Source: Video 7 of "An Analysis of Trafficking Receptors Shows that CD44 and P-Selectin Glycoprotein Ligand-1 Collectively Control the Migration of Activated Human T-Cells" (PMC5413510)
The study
The authors ask which surface glycoproteins on activated human T-cells serve as ligands for E-selectin, an adhesion molecule of inflamed endothelium, and test candidates by siRNA knockdown and flow assays.

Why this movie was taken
It is one of a set comparing T-cells given different siRNAs (scrambled control, single, double, triple). Here primary activated human T-cells were treated with bromelain, transfected with siRNAs against CD44, PSGL-1 and CD43 together, and about 24 h later perfused in a parallel plate flow chamber over a confluent monolayer of CHO cells expressing E-selectin (CHO-E). Single panel, transmitted light, no fluorescent marker. The protocol is 0.3 dyn/cm² for 2 min, then steps every 30 s from 1 to 5 dyn/cm²; which part the file covers is not labelled. Recorded at 1 frame/s, shown at 5 frames/s; whether each file frame is one recorded frame is unsure. No clock or scale bar is seen in the first and last frames.

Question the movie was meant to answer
How do T-cells with all three proteins knocked down interact with the E-selectin monolayer under flow, and does this change during the recording?

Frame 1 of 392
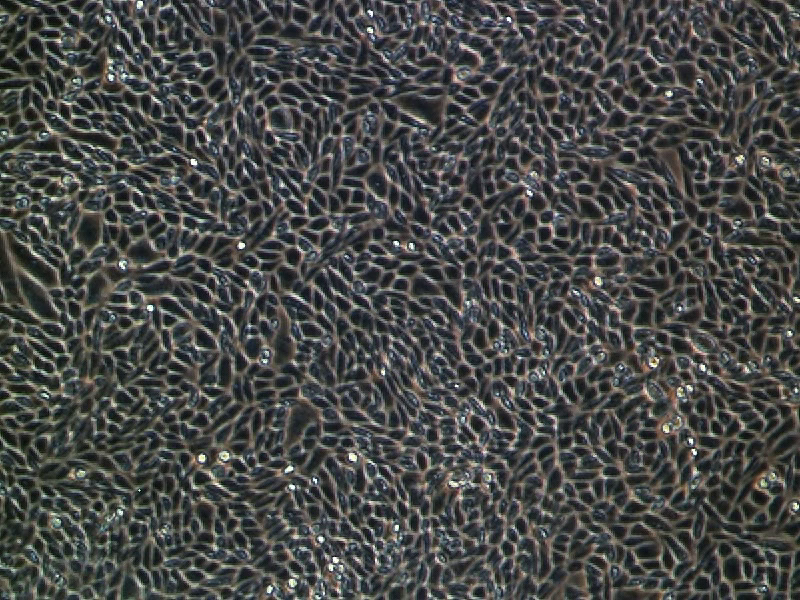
The CHO-E cells stand in for inflamed endothelium, presenting E-selectin to T-cells carried over them by flow. Known selectin biology is that the lectin domain binds, in a calcium-dependent way, sialyl Lewis X-type sugars on leukocyte glycoproteins. These bonds form and break quickly, so a captured cell rolls as new bonds form in front and old ones break behind, and raising shear tests how many bonds hold it. Here the T-cells have been depleted of three candidate sugar carriers, PSGL-1, CD44 and CD43; bromelain probably strips some existing protein while the siRNAs limit its replacement. On neutrophils, however, bromelain clipped PSGL-1 but left its E-selectin-binding region, and tethering to E-selectin, intact (PMC3823987), so depletion may be partial. If these three carry most of the binding, few cells should tether or roll; persistent rolling would point to other ligands or incomplete knockdown.

At the start, the CHO-E cells form an essentially continuous sheet, tightly packed polygonal and spindle-shaped cells with a few much larger, flatter ones among them, so nearly the whole floor can present ligand-binding sites. Small, round, refractile cells are scattered singly and in small clusters on the sheet. Some may be T-cells, but rounded mitotic or dying CHO cells look similar in phase contrast. A single frame cannot separate them or show rolling; movement along the flow will.

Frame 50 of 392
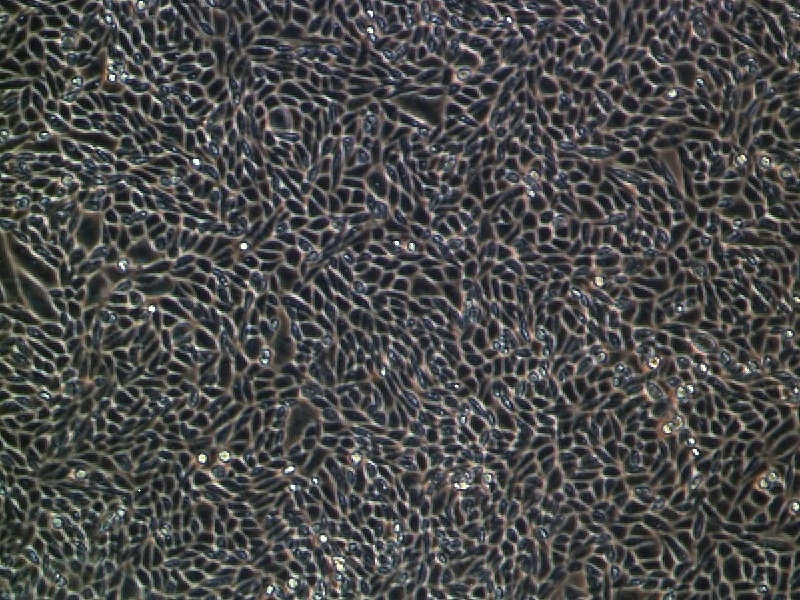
Drag from flow has probably just begun to act on the layer, but no T-cell visibly tethers or rolls on the E-selectin so far. Several of the small refractile round cells shift together in one direction, by less than a cell diameter, early in the interval, and then hold their new positions. Neighbouring round cells and the CHO-E sheet stay put, so this is not stage drift.

A single coordinated shift followed by arrest fits loosely attached cells leaning over on their anchors as fluid starts to push. Rolling would instead carry them steadily along. The shifted cells are therefore more likely rounded CHO-E cells or debris already on the sheet, although firmly held T-cells cannot be excluded.

No new round cell clearly settles on the monolayer. That agrees with poor capture after triple knockdown, but T-cells may not yet have arrived, and fast unbound ones could pass unseen between frames.

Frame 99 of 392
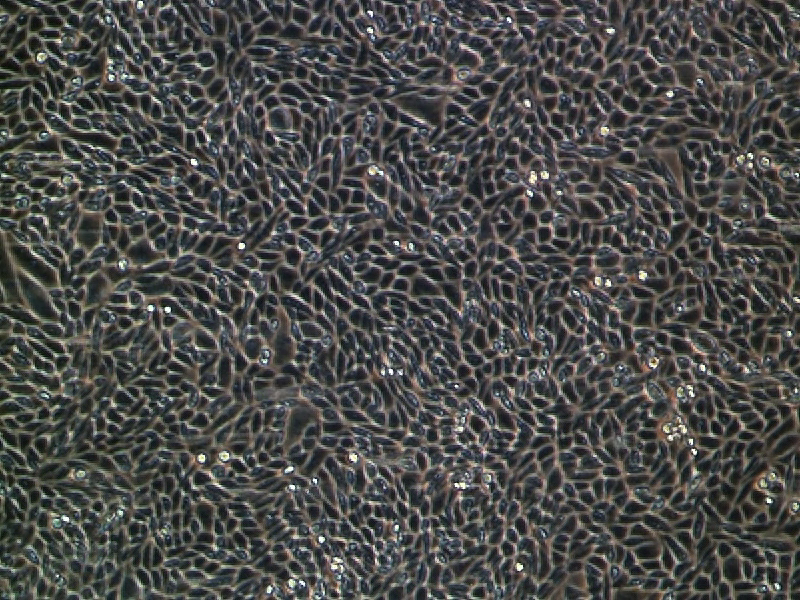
Flow over the layer has slackened and T-cells have arrived with it, some of them being captured by the CHO-E cells despite the triple knockdown. From about frame 61 the round cells that had leaned downstream swing back toward upright, roughly halfway within ten frames and further by 99, which shows that they are anchored and that drag fell. This is probably the switch from a faster opening flow to the 0.3 dyn/cm² perfusion of T-cells, because blurred streaks of cells passing too fast to be held begin at 62-64. The empty sheet at frame 50 therefore reflected T-cells not having arrived, not failed capture.

By frames 79-99, sharp, bright round cells have appeared where there were none, singly and beside existing round cells. Some creep downstream: at least one moves several cell diameters over about eight frames, while others barely advance. This stop-and-go motion fits rolling on a changing number of E-selectin bonds. Slow cells probably hold more bonds, though those beside round cells may simply be lodged there.

The binding could come from protein left by incomplete knockdown, or from other glycoproteins or glycolipids carrying the sugar. Resistance to higher shear cannot be judged yet.

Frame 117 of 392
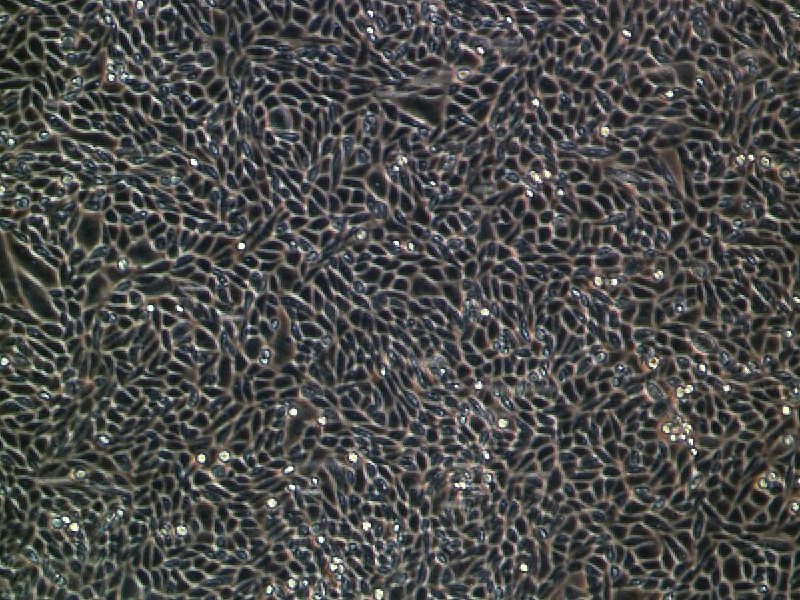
Capture is continuing, and more T-cells are now clearly rolling on E-selectin. One settles on the large flat CHO-E cell around frame 102, creeps about two cell diameters by frame 117, mostly at the beginning and end, and is joined by a second cell just upstream. Another advances steadily by three to four diameters over the same time, and a third covers several diameters in nine frames, quickly at first and then more slowly. All move along the direction of the passing streaks, on open sheet with nothing to lodge against, which strengthens the earlier rolling interpretation.

This motion is far slower than that of the unbound cells streaking past, so bonds must be carrying most of the drag. The different speeds probably reflect different numbers of bonds, perhaps through uneven knockdown or uneven E-selectin on the sheet. Losing the three proteins therefore does not abolish rolling here, though residual protein and other carriers remain indistinguishable.

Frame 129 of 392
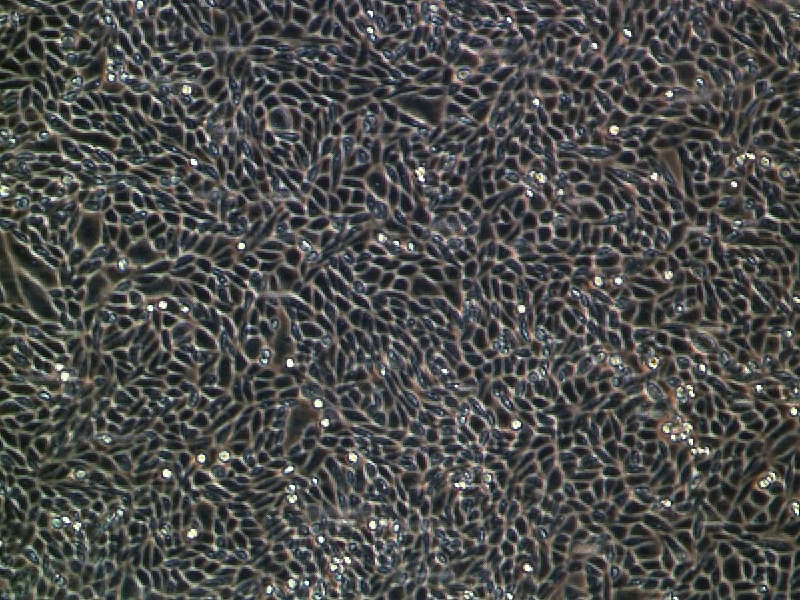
T-cells keep tethering to E-selectin and rolling, and the new feature is how unsteadily single cells move. One near a small cell cluster travels about ten cell diameters, fastest around frames 121-123, then almost stops by 127-129 on open sheet. Another, ahead of it, advances one to two diameters and stalls after about frame 123, while a third continues for about four diameters in uneven steps. Because the same cell changes speed while others behave differently, the cause is probably local: chance gain or loss of a few bonds, or patches of denser sugar or E-selectin. A shift in flow should have affected all of them.

New arrivals appear on bare sheet, including beside a large flat CHO-E cell around frame 125, so capture under flow still works. At least one bright cell leaves its site and cannot be followed; it may have detached or rolled on. Unbound cells still streak past, and no general wash-off is visible.

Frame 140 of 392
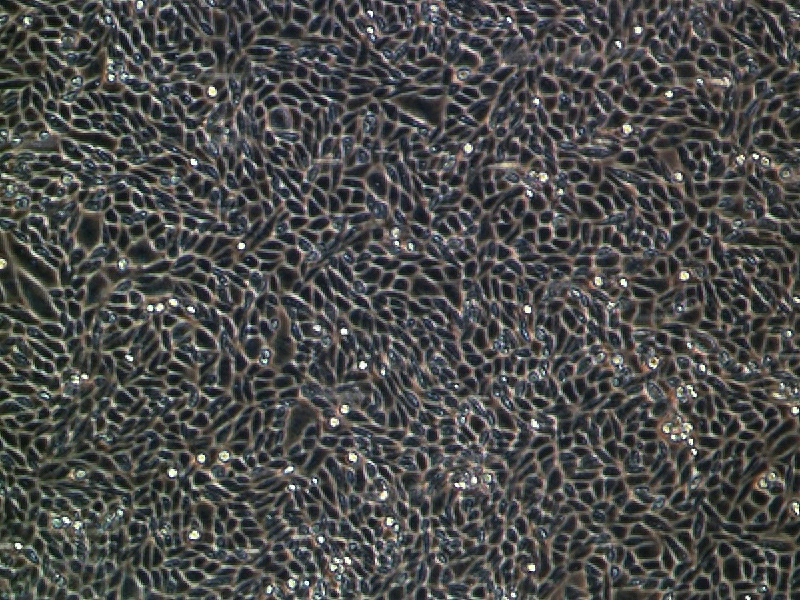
T-cells are still rolling on E-selectin, held by bonds weak enough that individual cells speed up, slow down or let go. Just downstream of a large flat CHO-E cell, two neighbouring T-cells feel nearly the same flow, yet one advances about three diameters and overtakes the other, which gains only one. This favours differences in bond number over differences in shear, although cell size could contribute. Another cell barely moves until about frame 131, then covers some eight diameters by frame 140, as expected if it lost bonds and re-formed too few to stop again. Others creep only one or two diameters, or stay fixed.

Turnover is also visible. A small bright cell group that had been creeping is gone between frames 138 and 140, and a streak downstream on the same line may be its detachment. A new cell appears nearby on bare sheet. Without general acceleration or wash-off, there is no sign of a shear step here.

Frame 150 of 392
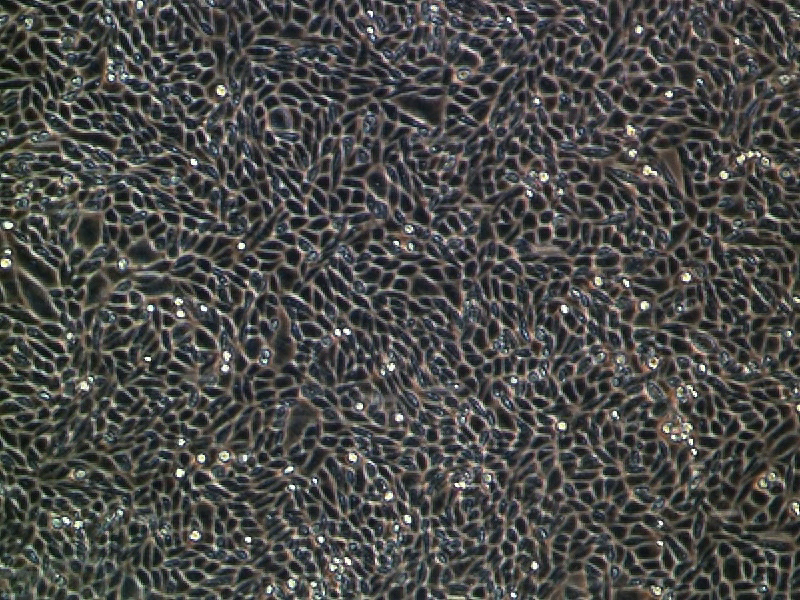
T-cells are still accumulating on the E-selectin layer through repeated capture, stopping and release, rather than settling into one steady roll. One rolling cell creeps until about frame 143, shoots ahead between 143 and 147, then slows sharply on open sheet, covering nearly twenty diameters in all. It probably ran on too few bonds for a few frames before new ones braked it. Another advances about four diameters, mostly between 143 and 147, then nearly halts. Elsewhere an upstream cell creeps up to a neighbour that hardly moves. Those two overlapping fast phases could hint at a brief rise in flow, but other bound cells stay slow, so local bond loss remains likelier.

Bright material seems to be caught beside a cluster of round cells by frame 142, pauses, and leaves downstream as a pair after 145; contact with the cluster may have helped hold it. Another T-cell appears on bare sheet by 145 and barely moves afterwards. Cells still streak past unbound, and there is no general wash-off.

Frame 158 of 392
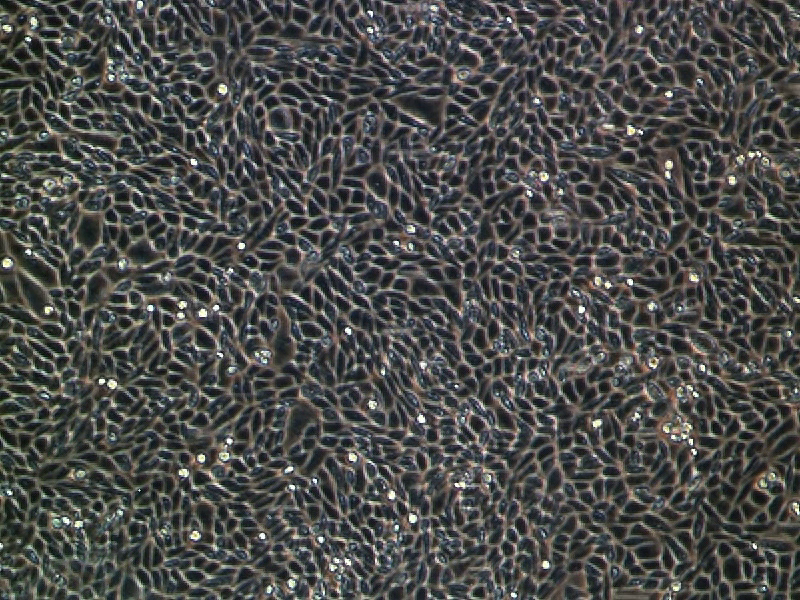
T-cells keep adding to the adherent population while held ones slip and re-stick at different times. That weakens the hint of a flow pulse at frames 143-147 and favours local bond loss. A neighbouring pair moves about two diameters by frame 151, then almost stops on open sheet. Another cell speeds up between 151 and 154, pauses, and is gone from its site by 157, probably released.

Within one row, the cell furthest upstream never moves, a new arrival at about 153 creeps forward to sit beside another stationary cell, and one that had been next to that cell rolls on by two to three diameters. Such different behaviour so close together again points to bond number rather than shear, although contact may help stop the newcomer. One roller reaches a stationary round cell by 157 and stays against it, probably lodged rather than more strongly bound.

More T-cells appear upstream at 153-157, some then barely moving. Unbound cells still streak past, and there is no general wash-off.

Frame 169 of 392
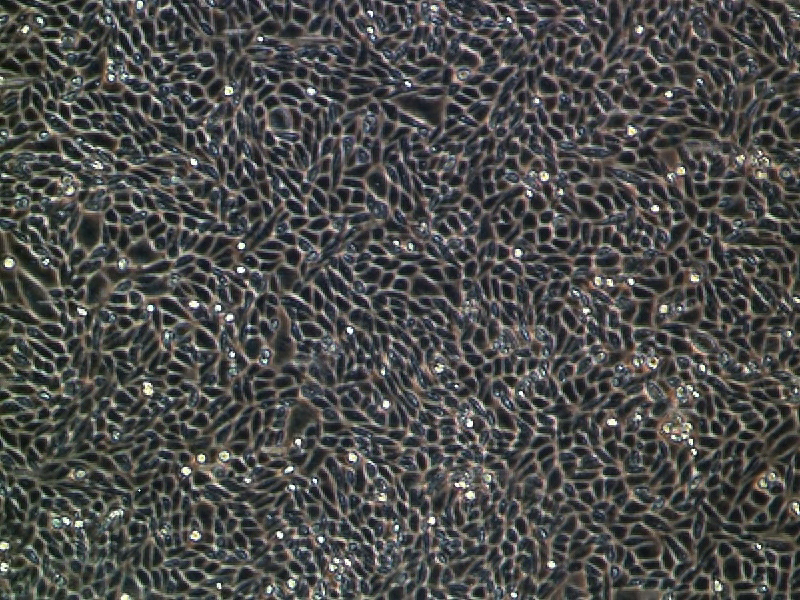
The T-cells still show weak, reversible E-selectin adhesion, and one now sustains a steady roll. Released beside a stationary group, it advances about eight diameters at nearly constant speed onto the edge of a large flat CHO-E cell. Bond formation in front and loss behind probably balance in this cell, so unsteady motion is not universal after the triple knockdown.

Nearby, one cell slows and stops on open sheet by about frame 162, while two others creep and then jump between 160 and 162. As neighbours stay put, chance bond loss remains likelier than a flow pulse. A small clump leaves a still-held round cell, crosses another large flat CHO-E cell and halts beyond it by 167. Its cells may share drag and bonds, or include debris.

More bright cells appear on bare sheet near the upstream side, and unbound cells still streak past. With capture continuing and no general wash-off, nothing here indicates a shear step.

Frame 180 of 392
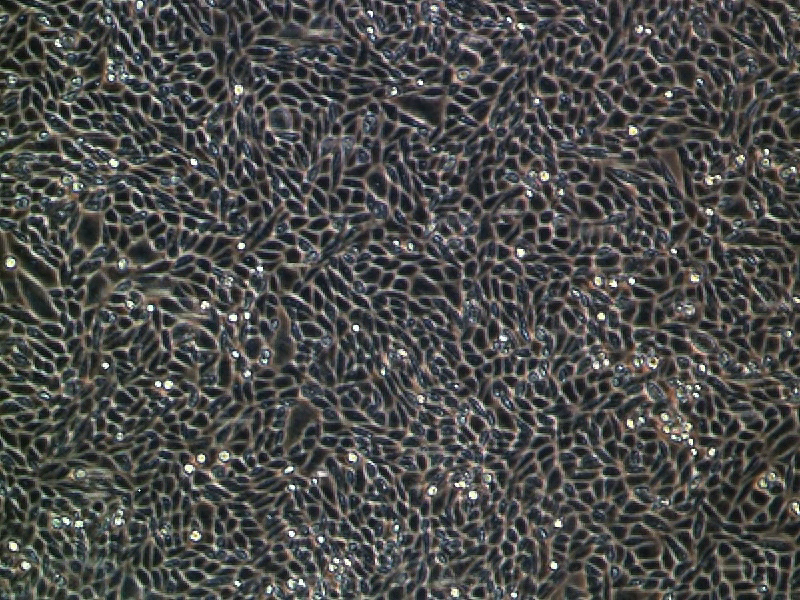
The T-cells are still being captured, slipping and re-sticking, and some now show directly how flow acts on weakly anchored cells. One attached pair, side by side across the flow, advances about two diameters by frame 171, swings into line with it and then stays put. The front cell probably lost or lagged bonds differently from its partner until drag turned the pair.

Beside it in the layer, a T-cell that barely moved until frame 173 jumps about three diameters by 175, passes a stationary neighbour and almost stops just ahead of it. Another keeps creeping two to three diameters while one nearby does not move. Local bond loss and renewal therefore still explain these jumps better than a rise in shear.

Release continues too: a cell on the edge of a large flat CHO-E cell is gone by 171, and one on another flat cell leaves between 178 and 180. New cells appear upstream and more gather at a downstream cluster, where contact may help hold them. There is no general wash-off.

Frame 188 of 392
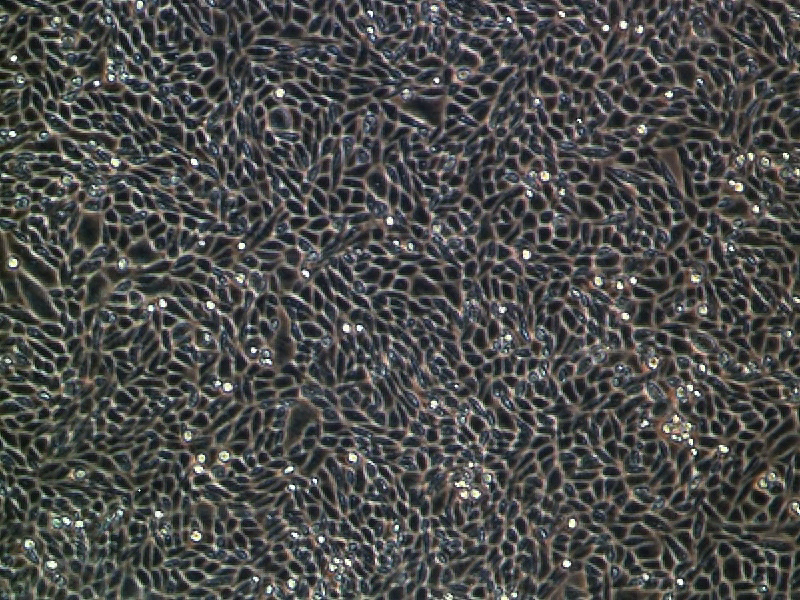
The bound T-cells now show their first shared response, a general quickening from about frame 182, as if drag on their E-selectin bonds rose abruptly. Until then only about a quarter of them moved noticeably over three frames; by 184 about half do. One roller speeds up between 181 and 184, then slows. Another advances about five diameters, mostly from 184 to 187. An adjoining pair, nearly still until 184, jumps about six diameters by 187 and almost stops again, still together. Two cells held side by side are gone after 185; one is probably the cell that then slides several diameters and pulls up behind a held cell at 188. The starts differ by a few frames, as expected if a common rise in drag breaks bonds by chance in each cell.

A first shear step is the likeliest cause. It falls 120 frames after T-cells entered the field, which matches the planned two minutes at 0.3 dyn/cm² if frames are seconds, although the anchored round cells tilt only slightly. Streaks of unbound cells also begin to fade from 182; faster, fainter passage and a thinning suspension could both contribute. Jumpers brake again and many neighbours barely move, so remaining ligands can absorb this rise without wash-off.

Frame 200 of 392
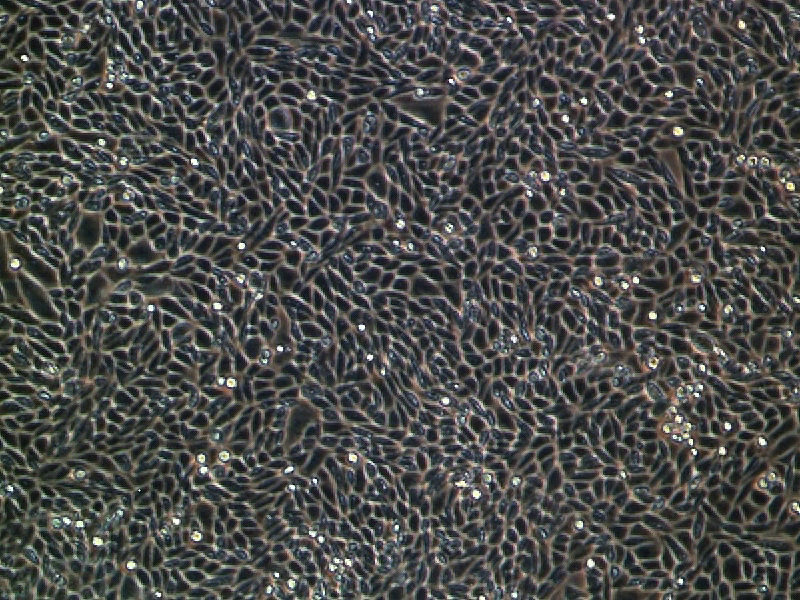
T-cells still move more than they did before frame 182, but the burst is settling, and more of them roll slowly and fairly evenly on E-selectin. Bond loss behind and formation in front are nearly balanced in these cells, probably because new bonds have taken up the raised drag. Three well-separated cells on open sheet each creep about three diameters over the interval without a marked jump. A fourth covers a similar distance, mostly before frame 192, then slows beside a large flat CHO-E cell.

Other cells still slip or let go. A small bright group almost stalls from 190 to 196, then jumps about five diameters by 200. One of two adjacent cells has left by 190 while its partner barely moves, and a downstream cell also leaves by 190. A cluster in the middle of the layer loses some of its cells.

Streaks of free cells drop to roughly a third of their earlier level, yet a cell has appeared beside the large downstream cluster by 200, either newly caught or rolled in. The number of bound T-cells stays about level, so capture and release are now close to balance; fewer arrivals with continuing release could soon tip this toward loss.

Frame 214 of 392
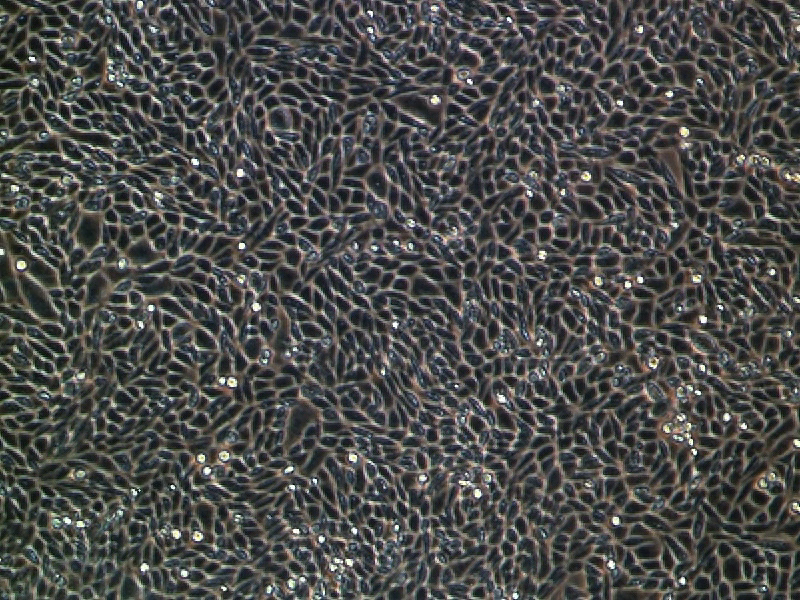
The T-cells pass from scattered slipping into a second shared quickening at about frame 212, thirty frames after the first, as a 30 s shear step would produce if frames are seconds. Between 204 and 207 several rollers jump a few diameters, but the bound population as a whole moves no more than just before, and the anchored round cells do not tilt. Those jumps are therefore better read as coincident bond losses than as a flow change.

From about 211 the response is general. The share of T-cells moving noticeably rises from about a third to a half, and long-attached round cells begin to lean further downstream. Since these cells lean back when flow falls, their tilt is an independent sign that drag has risen.

Individual cells still differ. One creeping cell shoots about ten diameters between 209 and 212, then slows on a large flat CHO-E cell, while another leaves its cluster after 212. Jumpers brake again, so new bonds still form quickly enough to catch them, and many neighbours never move. Somewhat more cells are now lost than appear, without mass wash-off.

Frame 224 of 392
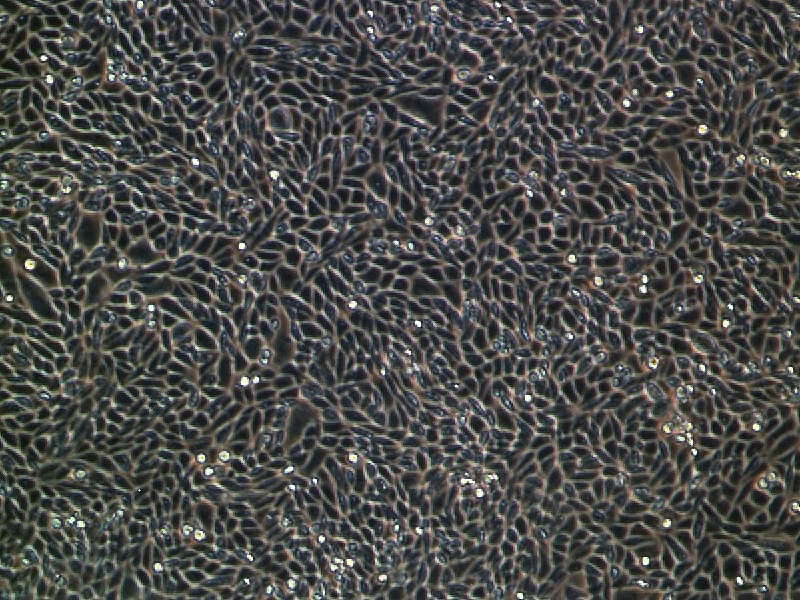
Most mobile T-cells now keep rolling on E-selectin instead of settling back into long pauses, as expected if drag stayed raised after the shared quickening at about 212. The anchored round cells agree: they lean further during these frames and do not swing back, which favours a lasting shear step over a brief surge. At least five well-separated rollers on open sheet advance about three to six diameters in ten frames. One of them is quick until about frame 217 and then brakes, while another moves almost evenly, so bonds are still being replaced and the cells are not all in step.

Weakly held cells give way. A small cell beside a larger bright one leaves it and covers some eleven diameters in stops and starts, while the larger one creeps only two. Two bright cells, one of them on a large flat CHO-E cell, are gone by about 219. One cell draws alongside a nearly fixed neighbour at 224.

Many others do not move, and few new cells appear, mostly upstream. Whatever ligands remain still support rolling, with individual losses but no wash-off.

